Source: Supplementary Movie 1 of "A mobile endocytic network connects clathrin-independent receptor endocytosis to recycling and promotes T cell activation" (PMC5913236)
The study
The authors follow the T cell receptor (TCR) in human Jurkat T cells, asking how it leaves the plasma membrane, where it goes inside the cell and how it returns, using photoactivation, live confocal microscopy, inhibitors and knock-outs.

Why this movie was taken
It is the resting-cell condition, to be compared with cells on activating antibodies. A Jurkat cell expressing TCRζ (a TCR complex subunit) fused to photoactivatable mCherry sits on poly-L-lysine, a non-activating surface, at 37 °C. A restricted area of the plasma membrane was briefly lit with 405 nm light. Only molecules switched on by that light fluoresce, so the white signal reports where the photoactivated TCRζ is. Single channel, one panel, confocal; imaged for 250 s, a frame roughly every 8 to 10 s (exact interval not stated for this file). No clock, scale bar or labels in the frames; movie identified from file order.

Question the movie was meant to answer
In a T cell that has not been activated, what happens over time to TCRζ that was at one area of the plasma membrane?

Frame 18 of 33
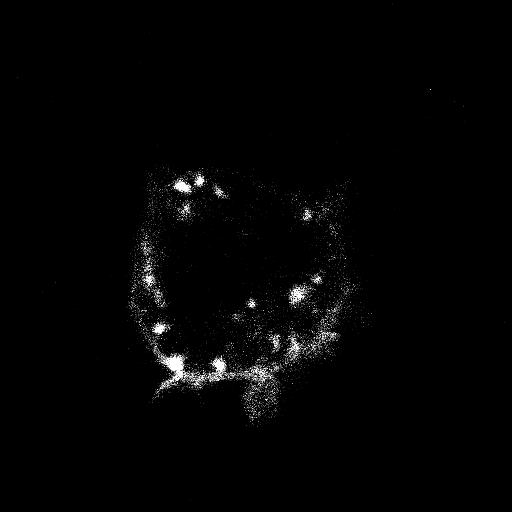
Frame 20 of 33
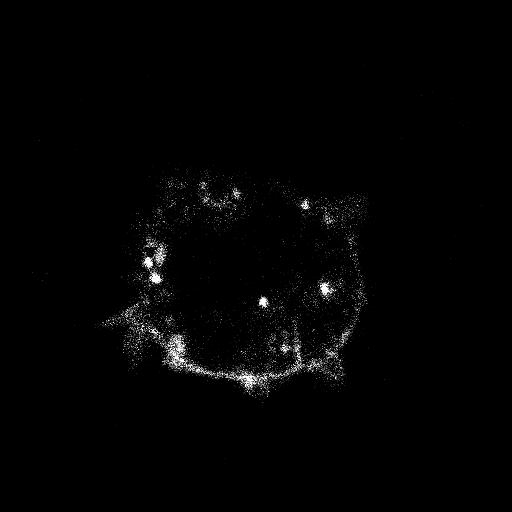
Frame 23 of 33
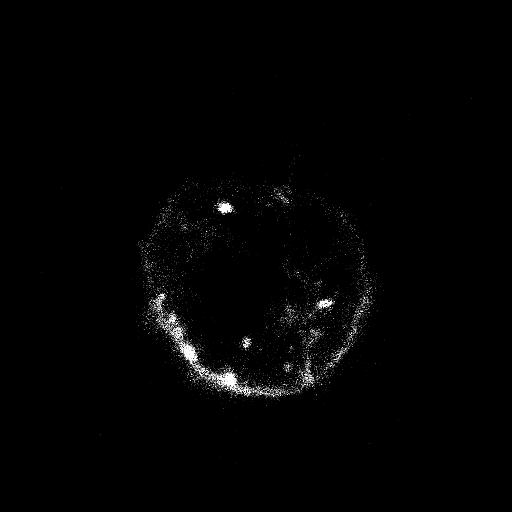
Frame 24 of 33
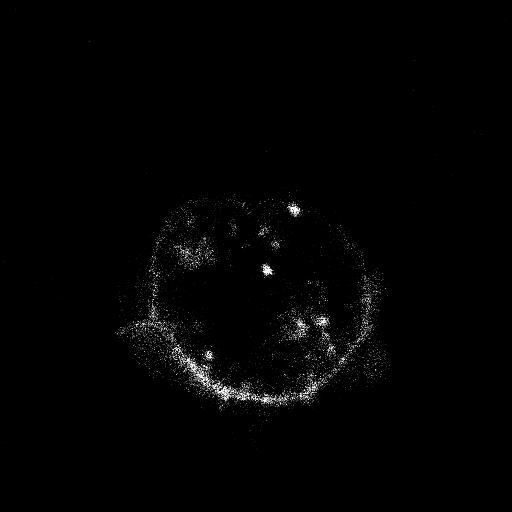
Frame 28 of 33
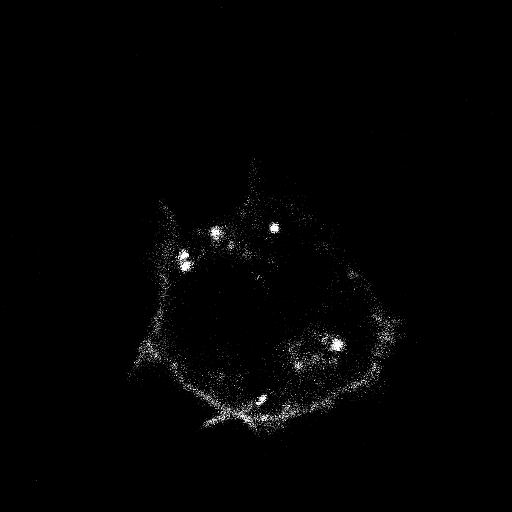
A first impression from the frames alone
The same stretch of surface bears ζ-bearing outward spikes and an inward ζ line, sometimes in turn. Seen: a thin ζ line runs inward from this stretch in frames 19-20 beside an outward web. In frame 21 the line is hard to find and a spike or flap projects outward at about the same corner. In frames 22-23 the line is back while the flap shrinks and disappears, and in frames 24-25 it looks like a beaded string. In frames 26-27 it is gone and a short outward spike stands nearby. The notes treat line and spikes separately. Inference: a collapsing protrusion may fold inward and leave a tubule, linking actin ruffling to clathrin-independent uptake of resting receptor. The alternative is one membrane sheet tilting through the optical section.

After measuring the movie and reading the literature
Inward receptor line and outward spikes are neighbours
In one resting T cell, a thin receptor-bearing line runs inward from the lower surface in 9 of 11 frames (about 80 seconds) while spikes and flaps come and go nearby, but they do not measurably take turns, and whether a spike ever folds inward to make the line could not be tested.

What cannot be tested comes first. One confocal plane about every 8 s in one cell cannot show whether the inward line opens to the medium, nor what makes it, and no other resting movie is supplied. The claim is confined to one corner of one cell.

After photoactivation at one flank, this resting Jurkat cell spreads TCRζ around its surface, fills mobile vesicles and keeps ruffling. The first reader saw, at the lower corner, an inward ζ line and outward spikes that sometimes took turns, and proposed that a collapsing protrusion folds inward as a tubule.

The line is real. Scored as a continuous inward ridge, it exceeds the null 95% level in 9 of 11 frames from 15 to 25, and in four frames beats all 65 null windows. Without choosing the site, the strongest inward peak of the traced membrane lies at the same place in 10 of those 11 frames. It weakens in frame 21, is not measurable in frame 24 and is gone in 26-27. Against this, puncta elsewhere can score 1.9-2.85, so middling frames are not specific alone and continuity across the gaps is inferred.

Starting at frame 15 changes the story. Projections arise first left of the line (15-17), then mainly right of it (18-22). Of the nine line frames, four have a projection within 20 pixels and seven within 40. Line and spike strength are uncorrelated in the same frame and from one frame to the next. The line precedes the flap (frames 20-22) said to make it. Taking turns is not confirmed and collapse into a tubule not supported, though 13 frames exclude only a strong link. The line is somewhat nearer to projections than random membrane at all six thresholds tried, never significantly (p 0.07-0.22).

The best reading, at about 60%, is an inward TCRζ structure beside ruffles with no demonstrated link. A sheet or furrow seen edge-on stays at about 30%: the line is as narrow as the edge-on cortex, which does not separate the two.

The paper counts vesicles; neither the text searched nor the figures viewed (Figs 1-3, Supplementary Figs 1-2) describe the line. A reviewer did object that invaginations and vesicles cannot be distinguished. The nearest study, PMC6912536, reports TCRζ in GRAF1-positive tubules in Jurkat cells on poly-L-lysine, making such a line expected. Endocytosis at protrusions also has precedent. What remains is one unlabelled, possible example of a known structure.

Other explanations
(a) One membrane sheet or furrow seen edge-on, moving through a single optical section: about 30%. FOR: line as narrow as the edge-on cortex (6-7 against 6-9 px); the cell changes shape; webs look like oblique sheets; gaps at f21, f24 could be z-motion. AGAINST: consistent narrow foot, beaded look in f25. Would explain line and flaps together; cannot be excluded.
(b) A collapsing protrusion folds inward and leaves a tubule: about 7%. FOR: flap shrinks f21 to f23 while the line rises 1.4 to 2.6 (1 event); precedent in other cells. AGAINST: the line precedes the f20-22 flap (3.6 at f15, 3.8 at f19, 3.4 at f20); the f21-22 projection base is 18-28 px from the foot; spike does not predict line in the next frame.
(c) Chance row of vesicles or noise for the whole series: about 3%; f24 alone may be this. FOR: puncta elsewhere reach 2.6-2.85. AGAINST: 10 of 11 unselected top peaks fall at one site; 4 frames beat all 65 null windows.

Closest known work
Nearest: PMC6912536 (opened). Same: Jurkat, TCRζ in GRAF1-positive tubules, including on poly-L-lysine (33.1 ± 33.5% of GRAF1 tubules positive for TCRζ); surface connection shown under Cdc42-Q61L. Differs: GRAF1 overexpression; no link to spikes in the passages read. Left as new: only that one resting cell without a GRAF1 construct shows a line of this look at about the same site over 80 s beside ruffles; its identity is not shown.
PMC4712783 (opened): GRAF1 carriers at the leading edge and protrusions of HeLa cells. Same: clathrin-independent uptake at protrusions. Differs: cell, cargo, mostly short-lived puncta.
PMC3753550 (opened): retraction of villous protrusions in Drosophila with tubular invaginations. Same: the proposed protrusion-to-tubule link. Differs: epithelium, dynamin/Rab5.
Abstracts only: PMC5358338, GRAF1-dependent membrane removal at protrusions; PMC8355319, ruffles colliding to form macropinosomes.

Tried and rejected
Same-frame and next-frame line-spike correlation and 2x2 co-occurrence at three window widths: no link. Spatial coincidence at six thresholds: p 0.07-0.22. Line width to separate tubule from sheet: uninformative. First ridge detector clipped intensity at 25 and missed lines visible by eye; redone, recovering f15, 19, 20, 23, 25. First membrane trace followed vesicles in f18, 19, 21; retraced. f28-29: f29 trace poor and not used. Other movies as controls: wrong geometry. Matching Fig. 1a to the movie by flipping: no clear match.

